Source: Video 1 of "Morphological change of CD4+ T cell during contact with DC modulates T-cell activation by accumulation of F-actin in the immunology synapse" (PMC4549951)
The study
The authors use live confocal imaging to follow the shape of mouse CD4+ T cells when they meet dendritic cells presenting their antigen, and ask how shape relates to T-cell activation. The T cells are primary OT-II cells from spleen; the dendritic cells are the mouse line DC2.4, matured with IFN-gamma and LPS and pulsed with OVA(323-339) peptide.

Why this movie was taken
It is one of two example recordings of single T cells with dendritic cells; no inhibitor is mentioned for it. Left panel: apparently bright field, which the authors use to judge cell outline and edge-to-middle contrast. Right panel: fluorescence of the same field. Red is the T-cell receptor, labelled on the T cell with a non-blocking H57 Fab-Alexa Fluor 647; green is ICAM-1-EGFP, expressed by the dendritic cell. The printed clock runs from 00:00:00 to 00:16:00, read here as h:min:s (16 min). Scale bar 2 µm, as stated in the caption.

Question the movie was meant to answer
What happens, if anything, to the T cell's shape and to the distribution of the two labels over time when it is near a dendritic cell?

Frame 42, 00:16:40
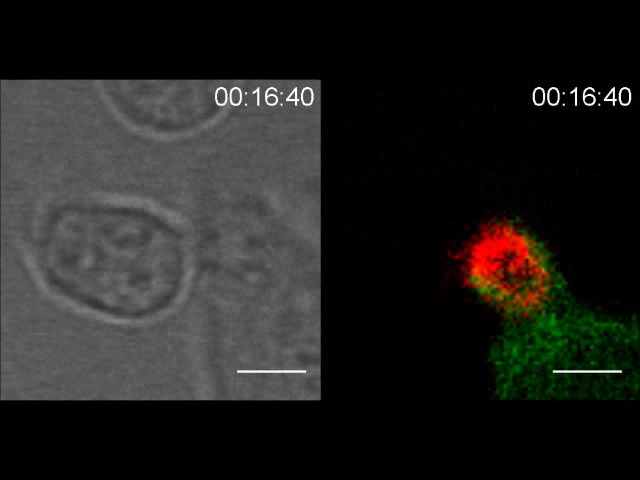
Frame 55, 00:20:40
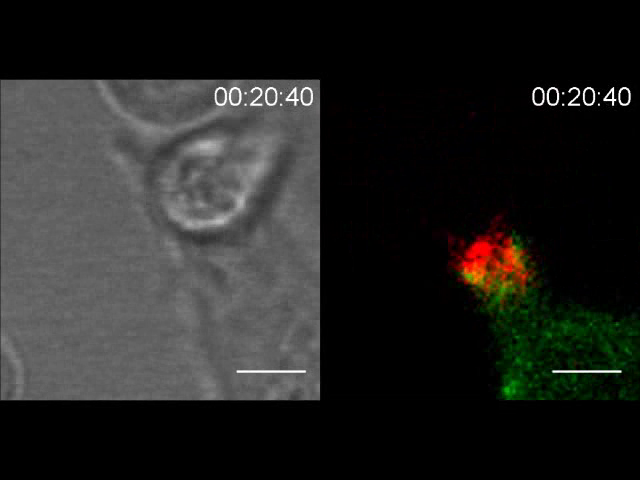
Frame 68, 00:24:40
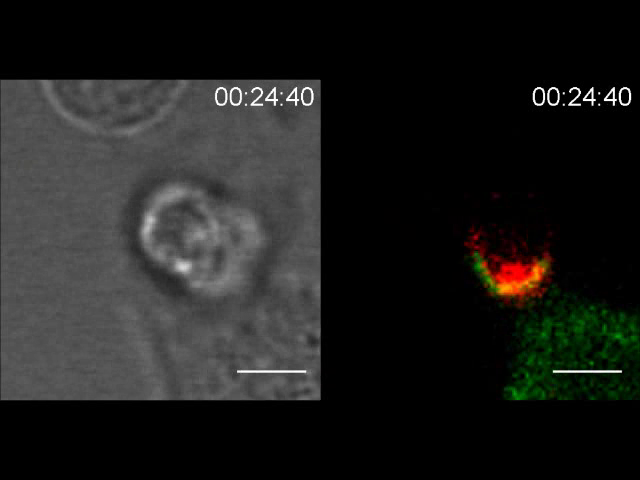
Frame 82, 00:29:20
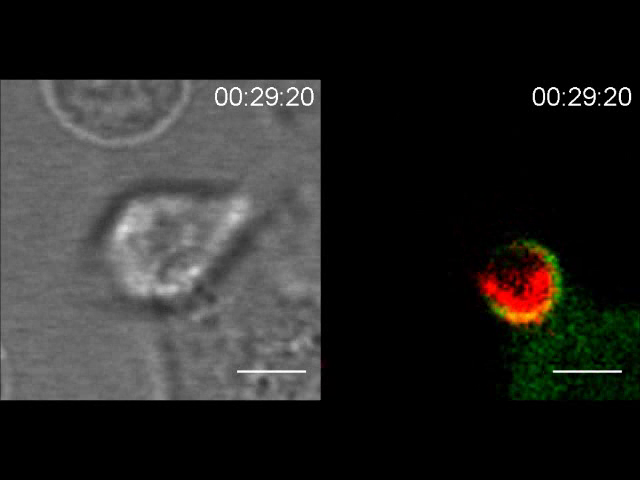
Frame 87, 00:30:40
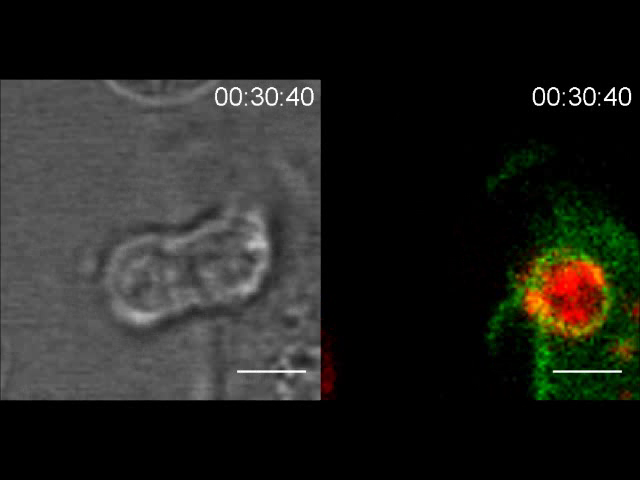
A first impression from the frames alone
The T-cell body appears almost bare of TCR while another T cell in the same field still shows a TCR outline. Frames show: TCR rings the whole cell at the start, gives a faint body outline at 00:16:00, and gives no detectable body outline from 00:16:40 on. At 00:30:00-00:30:40 a second cell at the edge shows a visible TCR-labelled membrane, so bleaching or display range alone does not easily explain the bare body. Established: TCR moves to synapses and is internalised, but near-complete clearance from the rest of the surface would be unusual. Inference: label could be pulled into the knob, trapped behind the neck, internalised, or lost if the knob was severed. The second T cell may have had less light exposure, so it is an imperfect control.

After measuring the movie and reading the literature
T cell's receptor label leaves its main body
As this one T cell binds a dendritic cell, its receptor label gathers at the contact and fades from the rest of its outline in the imaged slice, a pattern the paper's own figures already picture and whose completeness one optical slice cannot prove.

What cannot be tested comes first. There is one cell, one optical slice, clipped display, and no z-stack or neutral membrane dye. Whether the whole body surface lost its TCR, and how, is therefore open.

A T cell meeting an antigen-bearing dendritic cell normally gathers receptors at the contact. This cell plainly does so. In clock order, the side facing away from the DC keeps a strong red rim (115 grey levels at 08:00, with swings between 61 and 134 to 11:20), then dims from 12:00 and reaches 4-8 by 14:40-16:00, while the DC-facing side rises to about 200. Total red in the slice is 0.88M at 08:00 and 16:00 but varies between 0.77M and 1.14M, and it had already halved before contact. Some bleaching or focus change is therefore present, but one-sided loss with a brightening contact is best read as redistribution.

From 16:40 the body rim is 1.0-3.5 at 9 of 9 time points. Matched for distance from the bright knob, the far rim is close to background, and the same test does detect the rim at 14:40-16:00 in 3 of 3 frames. A slight excess nearer the knob, and readings above the bystander at 25:20-30:00, mean faint label or halo remains possible.

The first reader's control, a second cell with a visible rim (31-47), shows only that the channel works. A bystander touching the T cell, clear in bright field, shows no ring, so absence of a ring alone proves little here. The body probably lies partly above the knob. Focus alone is still a weak account: the rim had faded while in plane and did not return at an apparent refocus.

Video 2 does not repeat it (0 of 1): the distal rim stays near 200 for 31 min.

The source paper already pictures the pattern. Fig. 1a, apparently this cell, shows one TCR cluster and no body outline; Figs 1b, 4a, 6, S6A and S5 look alike, and in S5 the body is visibly in plane. Exceptions exist: S6B, the elongated cell in Fig. 7 and the nocodazole cell in S5 keep distal TCR. The text reports accumulation at the interface, not body depletion. Outside it, PMC9963302 reports most H57-labelled TCR transferred or internalised by 30 min, and PMC6616304 reviews rerouting of distal TCR to the synapse.

Verdict: a true but ordinary polarisation in one cell. What is left is its time course. A z-stack with a neutral membrane dye would decide completeness.

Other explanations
1. Body out of the confocal plane after 16:40 with appreciable TCR (about 12%). For: the bright-field bystander has no ring (1 of 1), so a ringless visible cell is not diagnostic; in-plane red more than doubles from 24:40 to 30:40. Against: rim already down to 4-8 while in plane; still absent at 30:40; Fig. S5 and the cytochalasin cell in Fig. 4a show in-plane bodies with TCR clustered.
2. Near-total clearance by surface transport, internalisation or release to the DC (about 8%). For: rim absent at two apparent focal settings; far rim near background. Against: slight excess near the knob, clipped blacks, no z-stack.
3. Bleaching or gain as main cause (about 2%). For: in-plane red halves before contact (1.53M to 0.79M), so bleaching or plane change does contribute. Against: one-sided loss with a brightening knob. The second cell shows the channel works but is newly arrived.
4. Late body is another cell, or the knob was severed (about 3%). The body jumps within one 40 s step, 16:00-16:40; apparent later contact with the knob argues against but does not prove.

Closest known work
PMC4549951 (source, opened): pictures the same pattern, apparently the same cell; no body measurement.
PMC9963302 (opened in passages), nearest outside paper: H57 Fab label, T cell-APC contacts; 'After 30 min, most of the TCR was either transferred to the APCs or internalized'. Same label and near-complete redistribution; it has markers for fate, this movie has none.
PMC6616304 (review, opened in passages): distal non-engaged TCRs are internalised and rerouted to the synapse; bystander TCRs are co-down-modulated.
PMC6127336 (opened in passages): TCR polarisation in conjugates at 30 min by imaging flow cytometry; no live time course.
PMC6748831 (abstract only): TCR export in synaptic ectosomes.
Left as new: only the time course in one cell.

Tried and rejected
Automatic bright-field segmentation failed; hand-fitted ellipses and ray maxima were used. Ray values at 18:40 and 19:20 (49.9, 12.0) came from rays crossing the knob and were dropped; the masked ring at those times gives 0.99 and 1.05. My earlier statement that the late body equals the bystander's floor holds at only 3 of 7 time points with both readings; the distance-matched test replaces it. 'Conserved total' was narrowed: it fluctuates and halves before contact. The second cell was rejected as a bleaching control because it is newly arrived. Focus proxies are weak evidence. Searches in checks found nothing closer.

